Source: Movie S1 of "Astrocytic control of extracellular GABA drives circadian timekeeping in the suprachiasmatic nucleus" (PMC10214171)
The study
The authors use long-term imaging, drugs and genetic tools in cultured SCN slices to ask what role GABA, the inhibitory transmitter used by almost all SCN neurons, has in circadian timekeeping.

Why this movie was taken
It is part of the basic description, an example recording with no drug treatment mentioned. It shows one free-running ex vivo SCN explant (organotypic slice cut at 300 µm from a 10- to 12-day-old pup) carrying the PER2::LUC reporter. Left: PER2::LUC bioluminescence, which reports the molecular clock and serves as phase reference (its peak is taken as circadian time 12, the start of circadian night). Right: fluorescence of iGABASnFR, a membrane-targeted extracellular GABA sensor delivered by AAV under the neuronal synapsin promoter. Both panels show the same slice, in greyscale. Such recordings lasted about 5 days; the frame interval is not stated, and no clock or scale bar is visible in the frames supplied.

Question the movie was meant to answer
Does extracellular GABA in the SCN change over circadian time, and if so, how does its timing relate to that of PER2::LUC?

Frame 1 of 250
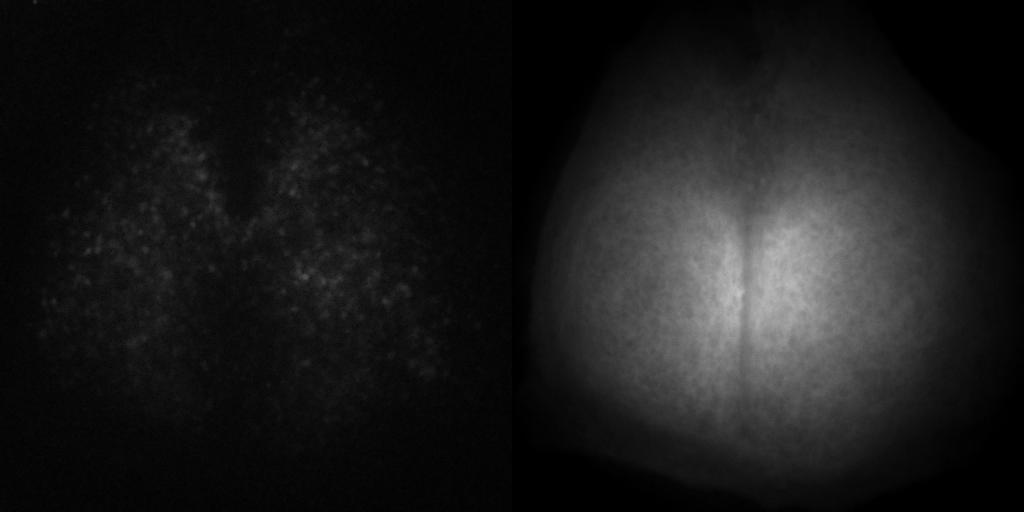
The slice holds the paired suprachiasmatic nuclei, normally about 20,000 neurons plus astrocytes, on either side of the third ventricle above the optic chiasm. In each cell, CLOCK and BMAL1 drive Per and Cry genes, whose proteins accumulate and then repress their own transcription over about 24 hours. Neuropeptides such as VIP hold the cells in synchrony, and electrical firing is known to peak in circadian day. Nearly all these neurons release GABA, while transporters on astrocytes and neurons clear it. Extracellular GABA therefore reflects release minus uptake and need not simply follow firing; the experiment asks whether it cycles, and at what phase relative to PER2.

At the start, PER2 is low: scattered cells glow weakly in both nuclei, more beside the ventricle and dorsally to laterally than in the ventral midline region. This suggests a phase away from the PER2 peak, although one frame cannot say whether PER2 is rising or falling. iGABASnFR is already bright across both nuclei, strongest beside the midline, and diffuse because the sensor coats the membranes of densely packed neuronal processes. That brightness combines GABA with sensor expression and tissue thickness, so only its change over time can report GABA dynamics.

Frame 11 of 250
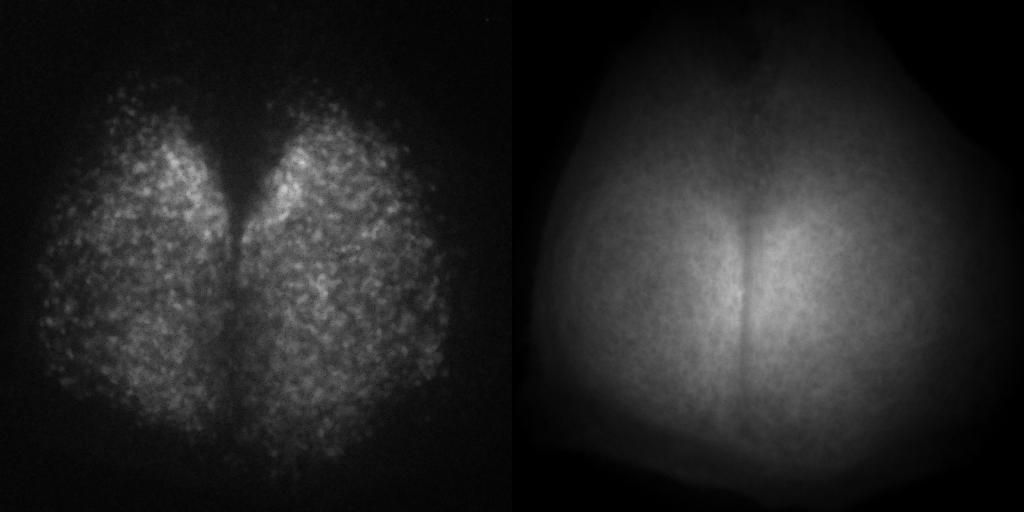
The clock cells are now on the rising limb of PER2 accumulation, so the recording opened near the PER2 trough, probably around subjective dawn. CLOCK-BMAL1-driven Per2 transcription, followed by translation, would be building up the protein. Dorsomedial cells lining the third ventricle brighten first, and ventral tissue away from the midline and cells through the rest of both nuclei follow; the ventral midline strip stays dim. Because the two nuclei rise together in this order, the cells are synchronized but not simultaneous. Dorsomedial phase leads are well known in SCN slices (PMC7616557) and are thought to reflect network coupling as well as regional differences between cells.

Over the same interval iGABASnFR dims slightly, by about 3%, across both nuclei and without a comparable regional sweep. Extracellular GABA is therefore probably falling as PER2 climbs into circadian day, when firing is expected to increase. If so, clearance may be outpacing release, though this movie does not measure uptake. Early bleaching could also dim the sensor; a recovery later in the cycle would argue for a true GABA rhythm.

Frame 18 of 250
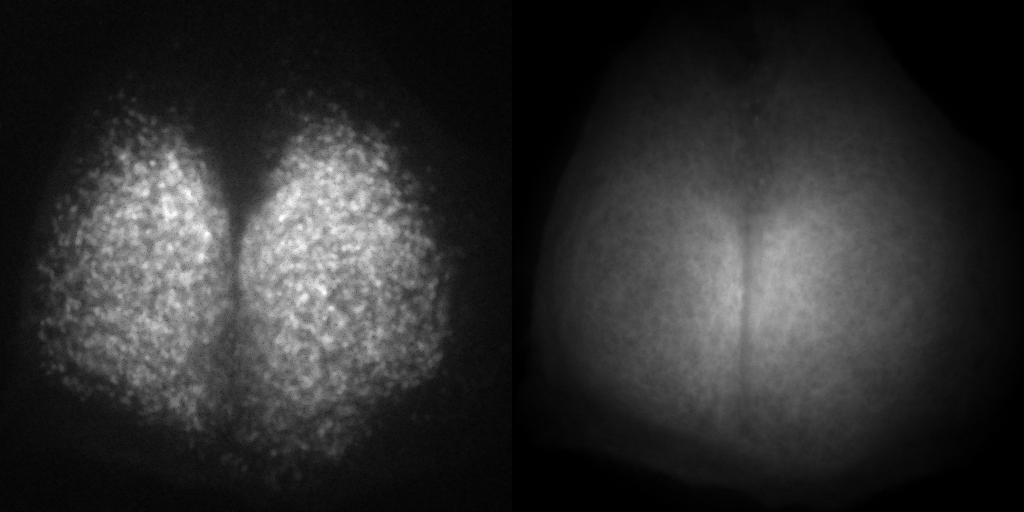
PER2 is building up in nearly all of the clock cells as the wave spreads from its dorsomedial start. Cells in the central and dorsolateral parts of both nuclei brighten steadily and catch up with the early cells beside the ventricle, which gain less and so stand out less. Those early cells are probably nearing their peak, with PER-CRY complexes starting to repress Per2 transcription, while later cells are still accumulating protein. The ventral cells remain dimmer than the rest but also gain little now, so they seem to hold less PER2 rather than to run late. If 250 frames cover about 5 days, this step takes roughly 3 to 4 hours, which would place the slice in mid to late circadian day.

iGABASnFR has stopped falling: it reaches a shallow low around frames 13 to 17 and is level to very slightly up by frame 18, again across both nuclei together. Extracellular GABA therefore probably bottoms out near the middle of circadian day, the hours when SCN neurons are known to be most active, and well before PER2 peaks. That would fit uptake rather than firing setting its level. Steady bleaching would have kept the signal falling, although it could have contributed to the first decline.

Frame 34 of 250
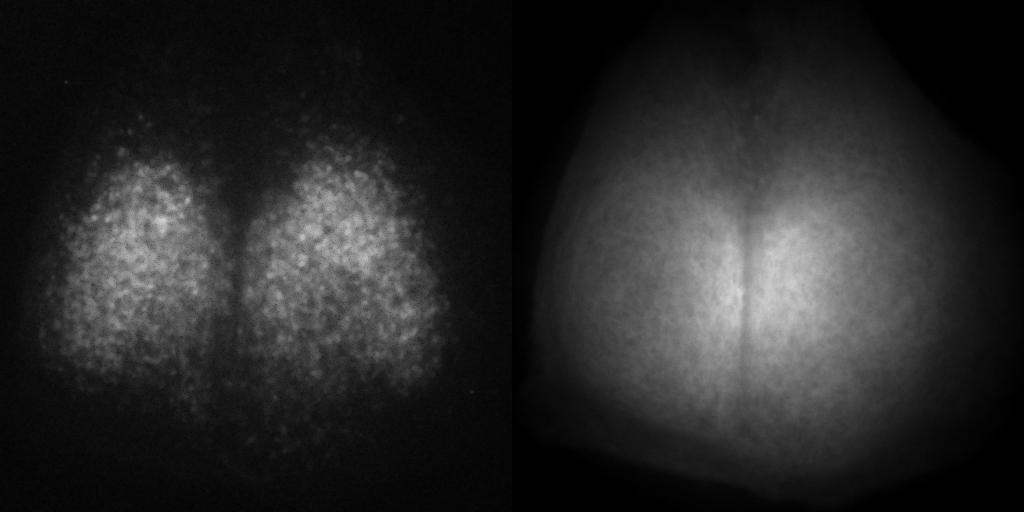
The SCN passes its PER2 peak and enters circadian night. PER2 is highest around frames 23 to 24 (about CT12), then falls, by frame 34 to well below its level at frame 18. PER-CRY complexes are presumably repressing Per2 transcription while existing PER2 is degraded. Ventral cells, the dorsal tips and cells bordering the ventricle fade early, while a central to dorsolateral group in each nucleus peaks two to three hours later and stays bright longest. The ventral cells therefore run ahead of the centre, and their dimness reflects weaker PER2 signal.

iGABASnFR starts to brighten from about frame 19, before the PER2 peak, rises fastest right at that peak, and slows by about frame 30, ending some 15% above frame 18 across both nuclei. Bleaching cannot produce this recovery, so extracellular GABA probably surges at the day-to-night transition, when firing is known to decline. Reduced uptake by astrocytes is a plausible cause: other work attributes the night-time rise of GABA in the SCN to a clock-driven fall in the astrocytic transporter GAT3 (PMC7616557), though nothing here measures it. Further cycles must show whether the rise repeats.

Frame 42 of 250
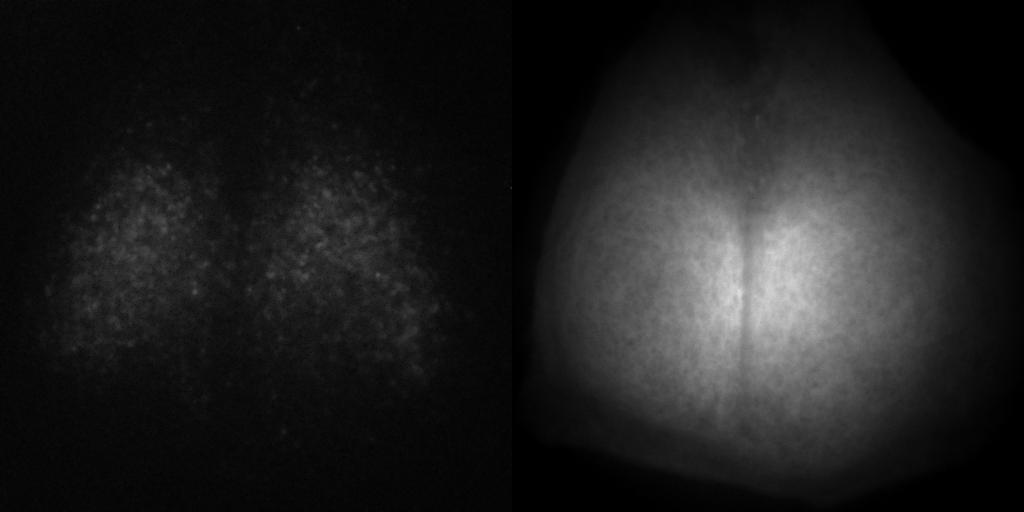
The clock cells move deeper into circadian night, and PER2 falls steadily toward its trough. Most cells in both nuclei are now dim. What glow remains is in the central to dorsolateral group that faded last, plus scattered lateral cells, while the ventricular border and ventral region are nearly dark, so the phase order survives the decline. With Per2 transcription presumably still repressed, degradation of existing protein is exceeding new synthesis. If the recording spans about 5 days, this is roughly CT21. As PER-CRY repressors are lost, CLOCK-BMAL1 should soon be freed to restart Per2 transcription.

Meanwhile iGABASnFR hardly changes. After its steep rise around CT12 it creeps up by only about 1%, tops out near frame 40 and is level at frame 42, in both nuclei together. Extracellular GABA therefore probably sits on a broad night-time plateau, when SCN neurons are known to fire least, and reaches its high before PER2 reaches its trough. GABA is thus not a simple mirror image of PER2: PER2 loses most of its signal here while GABA stays almost constant. A high level during low firing strengthens the case that firing alone does not set it; weaker uptake or non-synaptic release, possibly involving astrocytes, could hold it up.

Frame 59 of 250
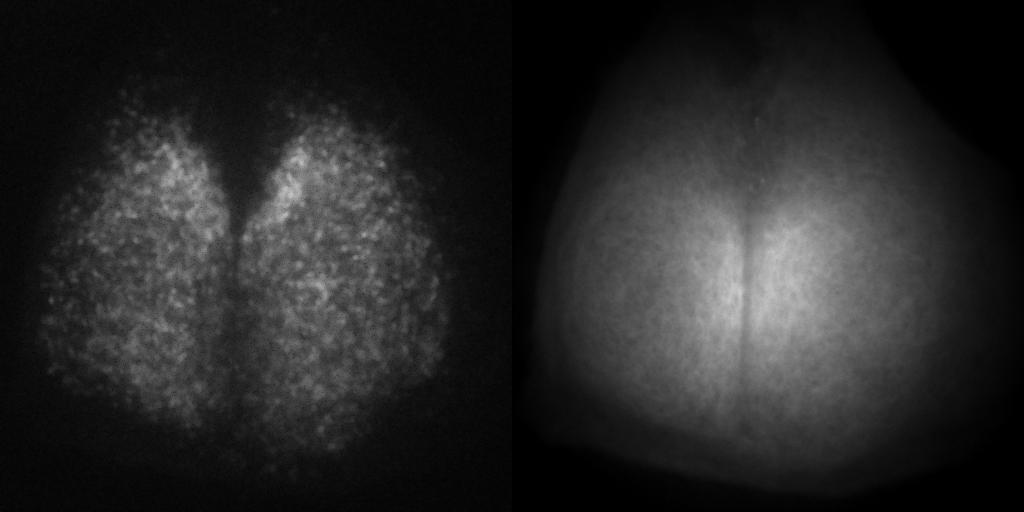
The slice crosses its PER2 trough around frames 45 to 47 and starts a second cycle, with PER2 climbing through early to mid circadian day. Loss of PER-CRY repression has presumably freed CLOCK-BMAL1 to restart Per2 transcription. The cells lining the ventricle dorsomedially form the first distinct band of renewed PER2, faint by frame 48 and clear by 51, while scattered central cells in both nuclei also stand out. Cells through the rest of both nuclei then fill in, including the ventral parts, leaving only the ventral midline strip dim. The same phase order as in the first cycle suggests that it is a stable property of the network.

iGABASnFR is already falling as PER2 crosses its trough and dims steadily across both nuclei, losing about 5% by frame 59, where it levels off. Extracellular GABA therefore probably began to decline in late circadian night, some hours before the PER2 trough, and reaches its low around CT6, while PER2 is still only half way up. This second fall, following a recovery, makes bleaching an unlikely main cause of the first. Neuronal activity is known to peak around mid-day, so stronger uptake remains a plausible but untested explanation.

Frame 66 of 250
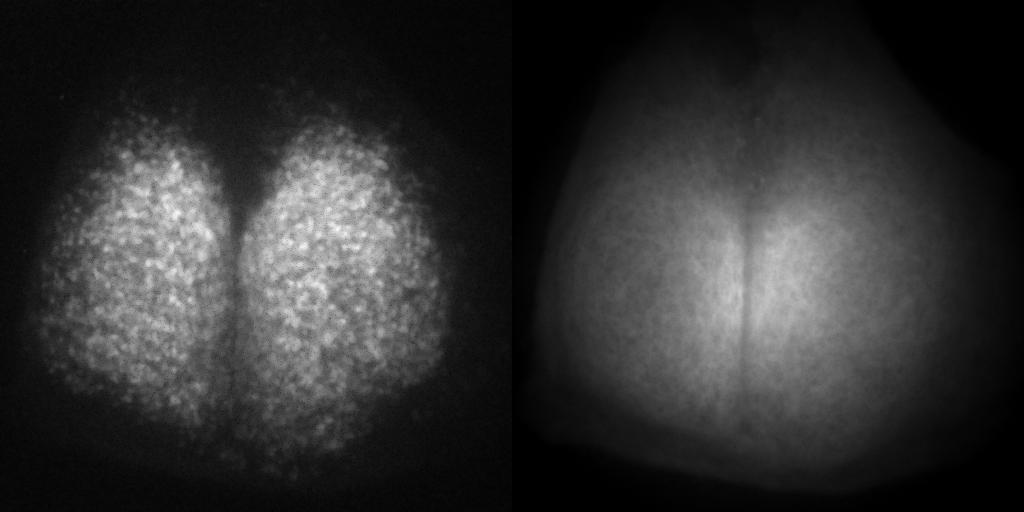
The clock cells are in mid to late circadian day of the second cycle, and PER2 accumulation has moved from its dorsomedial lead into the bulk of both nuclei. Cells lining the ventricle stand out as a band until about frame 61, then gain less while central and dorsolateral cells brighten steadily, so by frames 64 to 66 the band has merged into a broad field of high PER2. The early cells are probably nearing the point where PER-CRY repression and degradation balance synthesis, while later cells still accumulate protein. This repeats the first-cycle sequence, as expected if coupling holds each region at a fixed phase.

iGABASnFR turns around here. It is lowest near frame 60, about CT6 to 7, then begins a slow rise across both nuclei, up about 2% by frame 66, with no matching spatial wave. Extracellular GABA therefore probably has its low in mid circadian day and is already climbing while PER2 is still rising, so the two are not exact opposites. The low falls when SCN neurons are known to be most active, which is hard to explain by firing-driven release alone. The shared timing may mean that GABA spreads and is cleared across the whole tissue, although the sensor's diffuse signal could hide small regional lags.

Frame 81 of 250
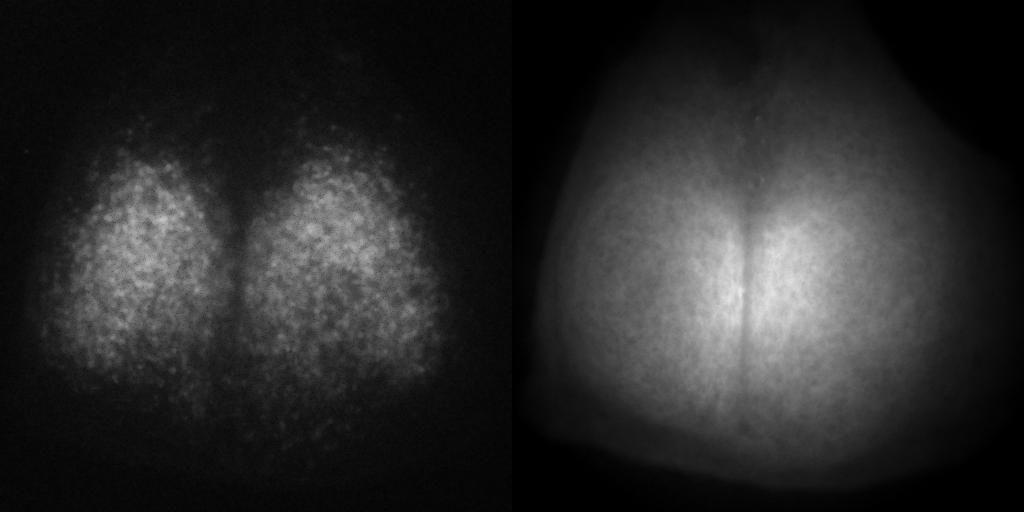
The clock network passes its second PER2 peak, around frames 70 to 72, and enters circadian night. Peaks roughly 47 frames apart are one circadian cycle, so each frame covers about half an hour and frame 81 is near CT17. PER2 is already fading in the ventral cells, dorsal tips and ventricular border while central and dorsolateral cells are still near maximum; those cells then dim too, but stay brightest. The decline repeats the first cycle's order, so coupling probably holds each region's phase, with PER-CRY repression and PER2 degradation presumably driving the fall.

iGABASnFR climbs throughout the interval, by about 12% across both nuclei. It gains speed before the PER2 peak, rises fastest at that peak and is flattening by about frame 77. This second surge at the same clock phase supports a true circadian rhythm in extracellular GABA, low in mid-day, rising steeply around CT12 and high at night. Since firing is known to fall now, reduced uptake remains a plausible cause, though the sensor cannot separate it from altered release.

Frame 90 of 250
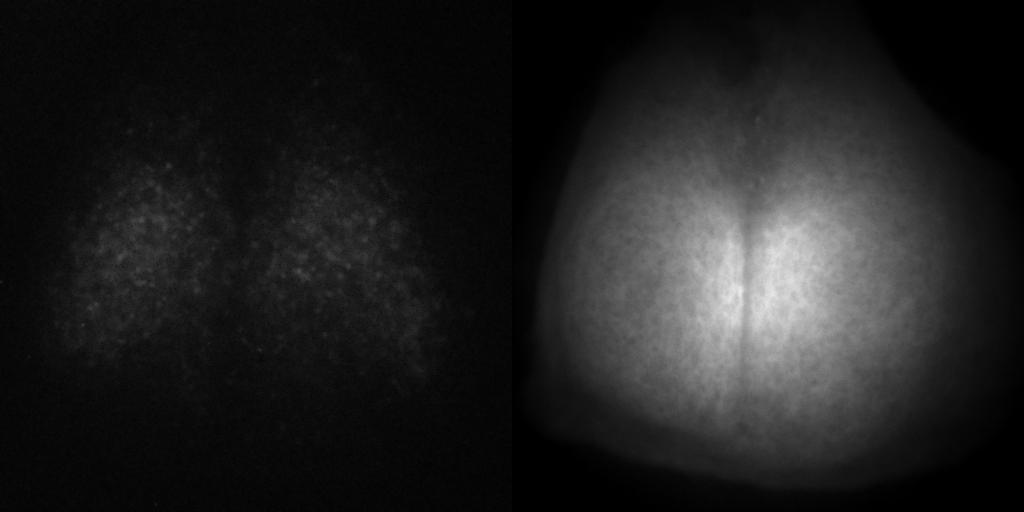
The clock cells run down their PER2 through mid to late circadian night, reaching about CT21 to 22. Over roughly 4.5 hours both nuclei lose most of their glow. The ventral cells and ventricular border go nearly dark, leaving scattered cells in the central to dorsolateral group and along the lateral edge. So steep a fall means that little new PER2 is being made and that existing protein turns over within hours, probably by phosphorylation and proteasomal degradation. The pattern closely matches frame 42, one cycle earlier, so the network has kept both its period and its regional order.

iGABASnFR stays on its night-time plateau: it gains less than 1%, is highest around frames 85 to 89 and is just starting to turn down by frame 90, with no sign of the regional sequence seen in PER2. Extracellular GABA is therefore probably at its late-night high, reached about CT20, while PER2 is still falling. A tissue-wide plateau while firing is known to be low fits slow control of a shared extracellular pool, plausibly through reduced transporter uptake, rather than local spiking.

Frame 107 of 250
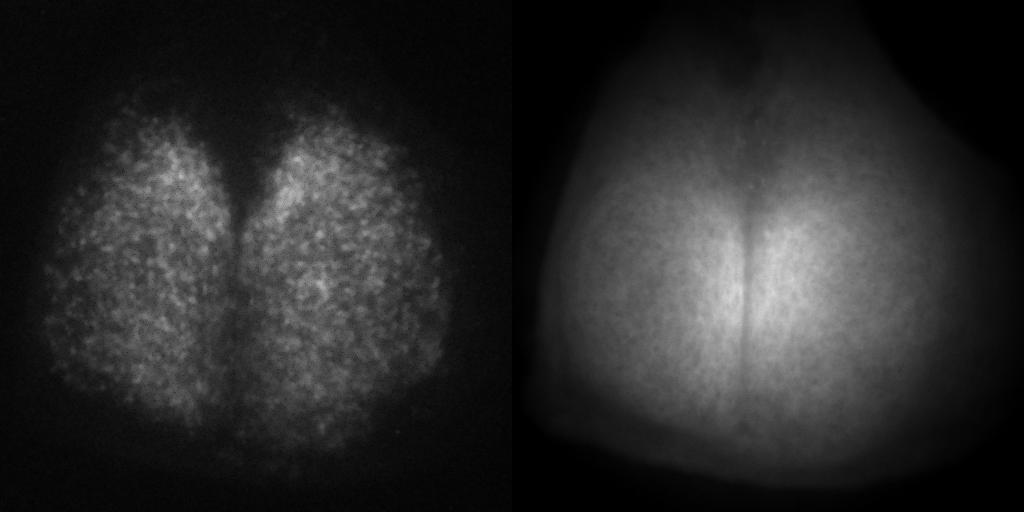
The clock cells pass their PER2 trough near frames 93 to 94 and begin a third cycle, reaching about CT6 by frame 107. Dorsomedial cells along the ventricle restart first, faintly by frames 94 to 96 and as a clear band by 98 to 99, about 47 frames after the same stage in the previous cycle. The rest of both nuclei fills in by 104 to 107, with the ventral midline still dim. CLOCK-BMAL1 has presumably escaped PER-CRY repression in the same regional order, so the slice is sustaining its rhythm without external cues. Scattered central cells, most distinct in one nucleus but present in both, stay visible through the trough and sharpen from about frame 94, perhaps because they express more PER2 or differ in phase from their neighbours.

iGABASnFR dims across both nuclei through the whole interval, by about 5%, and is near its low at frame 107. The fall is already under way when PER2 is at its trough, so extracellular GABA probably peaked earlier in the night and declines from late night to mid-day, while PER2 first bottoms out and then climbs. This recurrence strengthens the rhythm and makes steady bleaching a poor explanation. Renewed uptake could outweigh release from more active neurons, but release and uptake remain unseparated here.

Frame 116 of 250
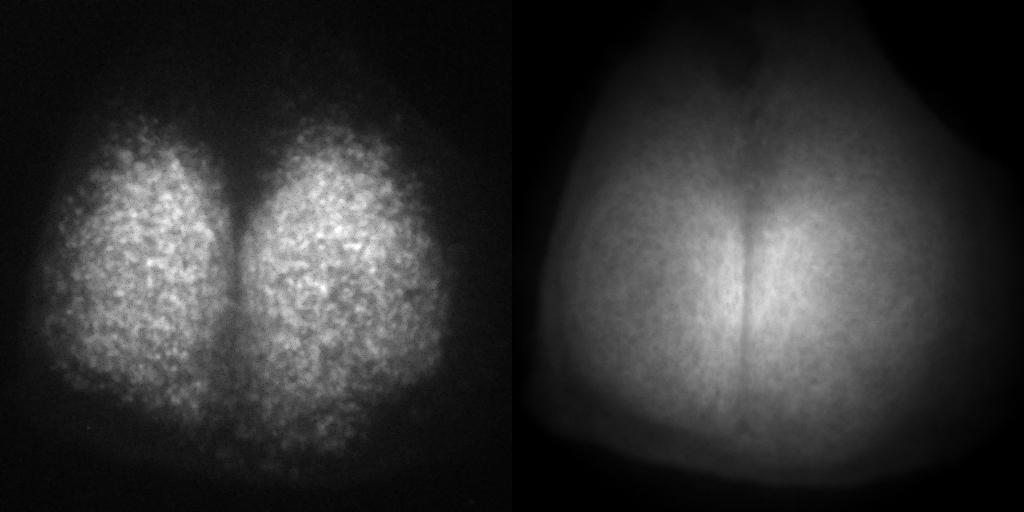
The clock cells reach late circadian day of the third cycle, about CT11, with PER2 nearing its peak. The early dorsomedial band along the ventricle is still distinct at frames 107 to 109, then merges into the surrounding tissue by 111 to 113 as central and dorsolateral cells keep brightening. By frame 116 those cells are brightest, while cells at the dorsal tips and ventral cells have stopped gaining and some may already be fading. Rising PER-CRY repression is probably slowing PER2 synthesis there first, while later cells still accumulate protein. A third repeat of this sequence indicates that the network is holding its regional phases without external timing.

iGABASnFR passes its low near frames 107 to 108, about CT6 to 7, and brightens by about 4% across both nuclei by frame 116, fastest at the end. Extracellular GABA is therefore probably already rising in the afternoon, several hours before PER2 peaks, as in the previous cycle. The low during the hours of highest neuronal activity fits strong mid-day uptake offsetting release, with that clearance perhaps weakening as circadian night approaches.

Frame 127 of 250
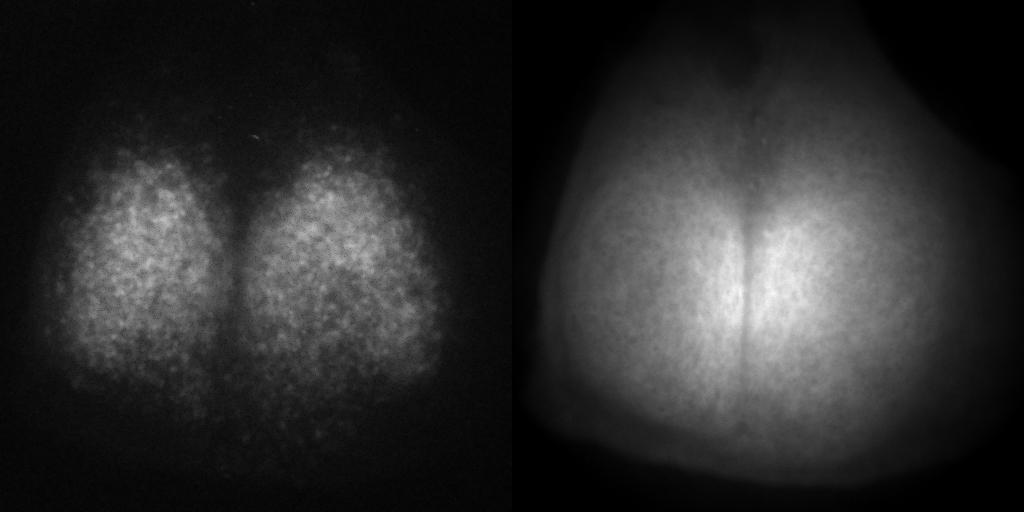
The clock network passes its third PER2 peak around frames 117 to 118, some 47 frames after the last, and reaches about CT16 to 17 by frame 127. Ventral cells and dorsal tips are already fading by frames 120 to 121, while central and dorsolateral cells hold their glow. From frame 123 these later cells dim too, though they remain the brightest. In one nucleus, a patch below the dorsolateral group is only about 70% as bright even at the peak, and falls roughly half an hour ahead of it. Its cells therefore probably make less PER2 and differ only slightly in timing. The fall presumably reflects PER-CRY repression of Per2 together with continuing PER2 degradation.

iGABASnFR brightens strongly across both nuclei, by about 9%, fastest at the PER2 peak itself and slowing by frames 122 to 125. Extracellular GABA is therefore probably surging around CT12 for a third cycle. The surge comes while PER2 is at its highest, so GABA does not wait for PER2 to run down; by the time PER2 is falling fast, GABA is almost at its night level. Falling transporter uptake remains a plausible cause, but altered release is not excluded.

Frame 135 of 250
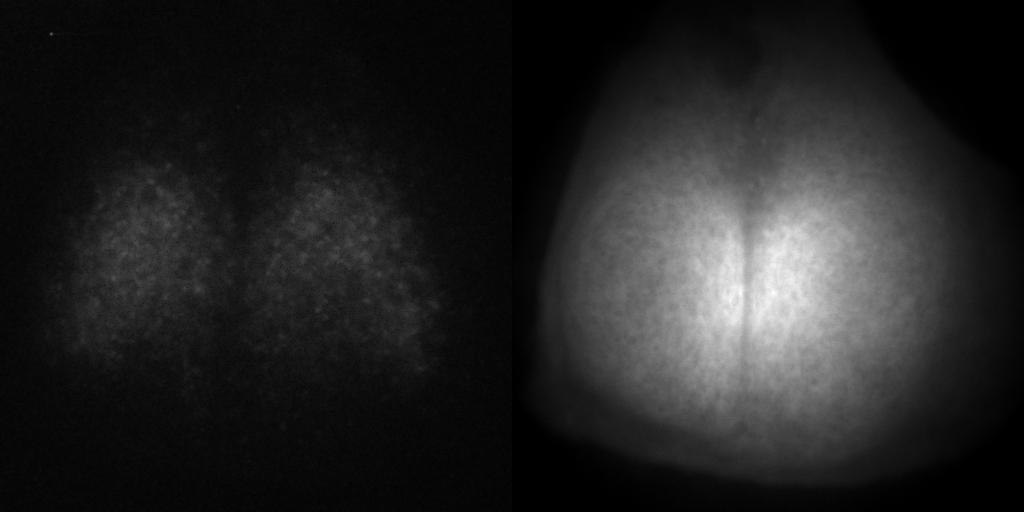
The clock cells clear PER2 through the middle of circadian night, reaching about CT20 to 21, and both nuclei lose most of their glow within roughly four hours. The fall is continuous, so degradation is probably outrunning synthesis throughout, with Per2 transcription still repressed. Ventral cells and the ventricular border are nearly dark by frames 132 to 134, while central to dorsolateral cells and some along the lateral edge keep a faint signal. The patch in one nucleus that holds less PER2 stays dimmer than the dorsolateral group above it, so that local difference persists through the decline. The state resembles frames 42 and 90, about one and two cycles earlier, so regions are not drifting apart; the third PER2 peak was only about a tenth lower than the first, a mild loss that could come from the reporter or the tissue.

iGABASnFR gains only about 1% and is flat at its high by frames 133 to 135. Extracellular GABA is therefore probably on its night-time plateau again, close to turning over while PER2 is still falling. Because this plateau is shared by regions whose PER2 falls at different times, GABA seems to follow a tissue-wide balance of release and clearance, plausibly set by transporters, rather than each region's local PER2 phase.

